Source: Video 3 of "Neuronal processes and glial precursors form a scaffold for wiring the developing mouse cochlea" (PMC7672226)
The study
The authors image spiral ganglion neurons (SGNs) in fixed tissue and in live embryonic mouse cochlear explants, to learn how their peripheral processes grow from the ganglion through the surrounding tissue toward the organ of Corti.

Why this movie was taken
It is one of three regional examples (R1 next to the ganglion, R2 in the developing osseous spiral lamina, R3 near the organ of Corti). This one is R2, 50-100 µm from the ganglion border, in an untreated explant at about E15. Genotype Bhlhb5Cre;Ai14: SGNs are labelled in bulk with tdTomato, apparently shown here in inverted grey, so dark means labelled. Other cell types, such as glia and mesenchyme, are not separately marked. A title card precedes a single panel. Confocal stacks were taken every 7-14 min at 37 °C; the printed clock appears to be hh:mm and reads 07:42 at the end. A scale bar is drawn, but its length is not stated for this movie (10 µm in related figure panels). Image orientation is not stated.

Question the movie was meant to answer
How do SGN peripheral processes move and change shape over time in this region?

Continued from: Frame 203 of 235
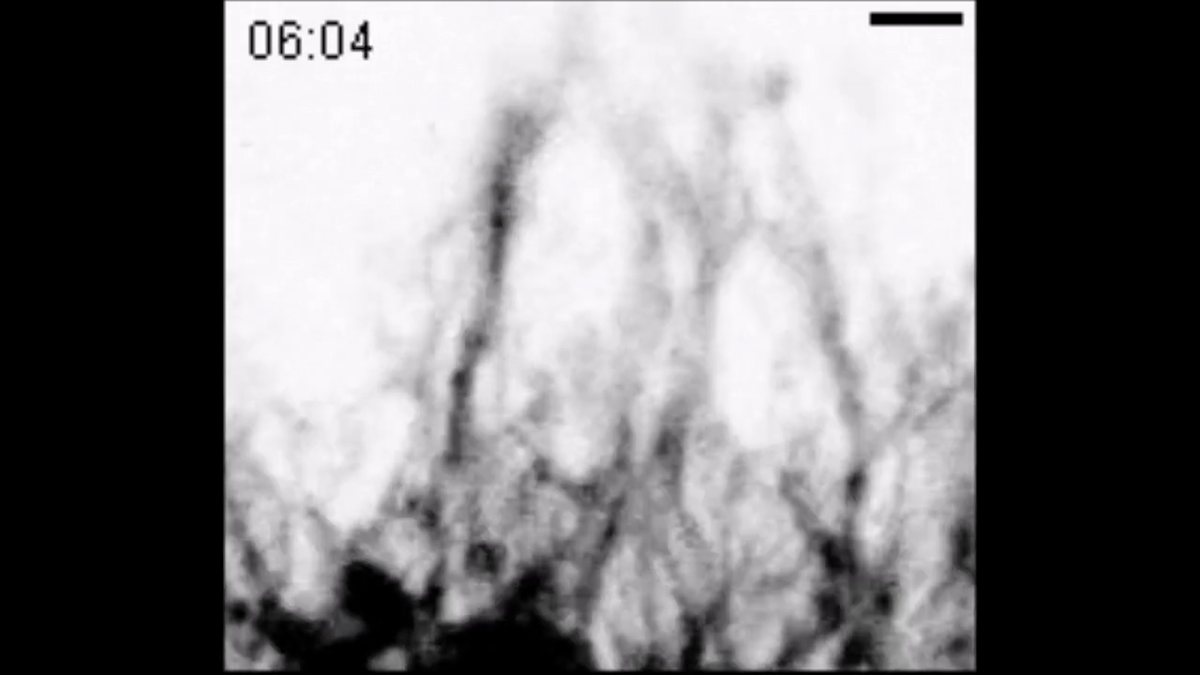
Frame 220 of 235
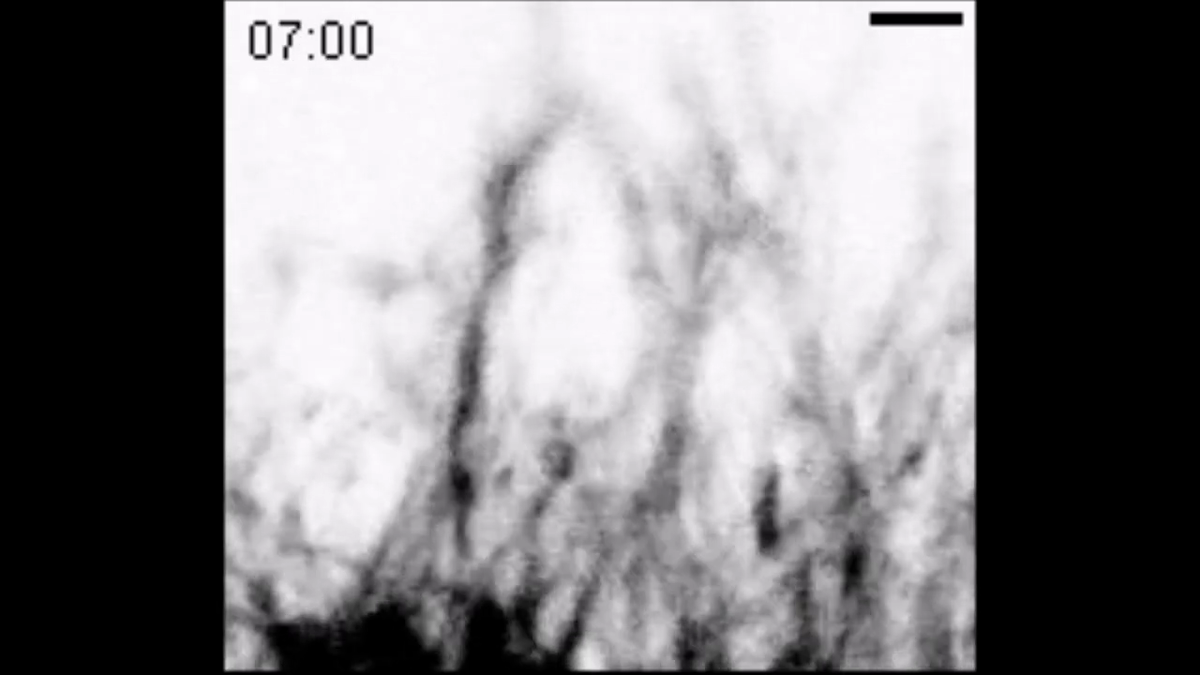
The central bundle bends again rather than advances. Its end, blunt at 06:04 and 06:18, leans back toward the middle processes by 06:32, as it did between 05:22 and 05:50, and by 07:00 the label still runs along an oblique segment ending near the faint strand already ahead of it, with little net outward gain. Followers may fill that route repeatedly, or the shaft behind may be pulled back and forth. The faint arch between this apex and the middle processes becomes clearer around its long unlabelled space and persists to 07:00, though projection overlap is possible. The labelled fringe slips another 3 µm or so toward the ganglion, so an apex that holds its place is still moving away from its base.

The outer flank loses ground: its compact tip is gone by 06:18, and the distal shaft fades by 07:00, from retraction or defocus. The middle processes gather into a denser node by 06:46, then splay.

Nearer the ganglion, a short oblique process gains a bulbous tip at 06:18, loses its visible stalk, and becomes a radially aligned rod about 9 µm long (if the bar is 10 µm) without clear advance. It may be a reorienting growth cone, or a fragment. Beside the bundle, a faint lateral strand appears by 06:32, probably exploratory.

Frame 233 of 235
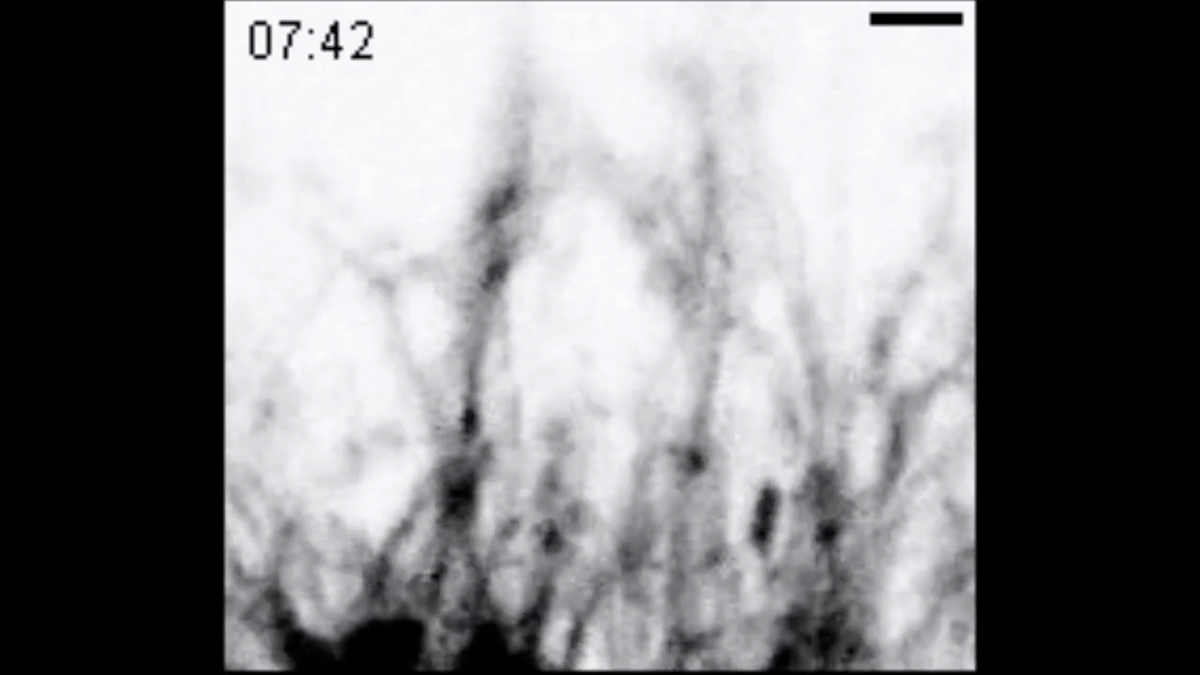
The central bundle gives up its turn and settles back onto a radial line. Its oblique distal segment swings outward by 07:14, and by 07:28 the shaft is nearly straight, with a faint tip ahead. The followers' commitment to the oblique route that I proposed was therefore temporary. Tension along the shaft could pull it straight, perhaps after weakened contact with the middle processes. Its roots gather into a dense node, while separate swellings along the shaft by 07:42 may be followers or varicosities.

The faint lateral strand persists, arches around a rounded unlabelled space, and becomes a thin side process, probably skirting an unseen cell. A swelling on a middle process, visible from 07:14, slips back about 3 µm (if the bar is 10 µm), while a fine strand sharpens beyond it.

The rod changes shape but does not advance, making a fragment or stalled neurite likelier. The outer flank strands reappear, so their earlier loss was partly defocus or was reversed by regrowth.

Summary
Spiral ganglion neurons send peripheral processes across the future osseous spiral lamina, led by growth cones that advance, pause, turn and withdraw while the shafts behind them bundle and separate. Early on, several neurites converged on one central bundle, and their outer ends briefly joined around unlabelled gaps (01:10). By about 01:38 the bundle had straightened along a line that a faint tip already occupied, with only a small gain in reach. From then to 02:48 separate tips advanced at different paces, and the flank processes became more parallel. The bundle's label then switched to a newer strand on its other side (03:44-03:58) and back again (04:54). Around 03:16 the outer growth cone swung inward, partly reversed, then committed to the turn by 04:54. Later, middle processes extended and formed arches with neighbours (05:22-06:04), while the bundle's apex leaned toward them, drew back, leaned again, and returned to a radial line by 07:42. Throughout, the labelled fringe near the ganglion slipped back, by about 20 µm in all (if the bar is 10 µm). So although the main bundle's apex hardly moved in the field after 02:48, it ended some 10 µm farther from its base. Adhesion, shaft tension and unseen cells probably all contribute.

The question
The movie answers this partly. The processes move in bursts: the outer growth cone gained about 9 µm in 28 minutes and 9-11 µm in the next 42 (if the bar is 10 µm; frames 121-143). They then turn and backtrack (143-181). Their shafts straighten, lean, fork and rejoin, so bundling is dynamic (91-121, 164-233). The general direction is outward, but paths are neither steadily straight nor final. The backward slip of the fringe means that speeds read in the field probably underestimate growth relative to the tissue, and that small backward steps need not be retraction. Whether the explant drifted or the tissue drew in cannot be told here. Bulk label, focal changes and 14-minute steps between clock times prevent reliable tracking of single neurites. Unlabelled glia leave the cause open, and one movie per region cannot settle any regional difference.

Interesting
1. Later processes often seemed to use an earlier line: label settled where a fainter tip had been (frames 113-121), and a later tip headed toward an earlier tip's position (181-203). In the study's sparsely labelled R2 movie, a following growth cone can be seen climbing a labelled shaft, so followers are plausible here. Both could still follow one glial track. Confidence is moderate to low. Sparse two-colour neuronal labelling with a glial reporter, plus pioneer ablation, would separate these.

2. Arches opened and closed, and an elbow straightened (143-233), while the fringe slid toward the ganglion. In olfactory explants, an explant border that pulls on its axons makes bundles unzip and form new loops, whereas cytochalasin promotes bundling (PMC5478281); the same balance of tension and adhesion could act here. Confidence is moderate for the shape changes and low for the force. Laser severing should produce recoil. Blocking myosin II would be a weaker test, because blebbistatin had no visible effect on axon tension there.

3. Processes repeatedly bowed around unlabelled spaces that changed shape (113, 203-233). In a companion movie, an SGN process winds closely around Plp-GFP glial precursors, with bodies about 10 µm across, so glia are good candidates, but mesenchymal cells may fill the gaps too. I am fairly sure of the spaces but unsure what fills them. Co-imaging glial and Pou3f4-positive mesenchymal reporters in R2 would show which moves first.

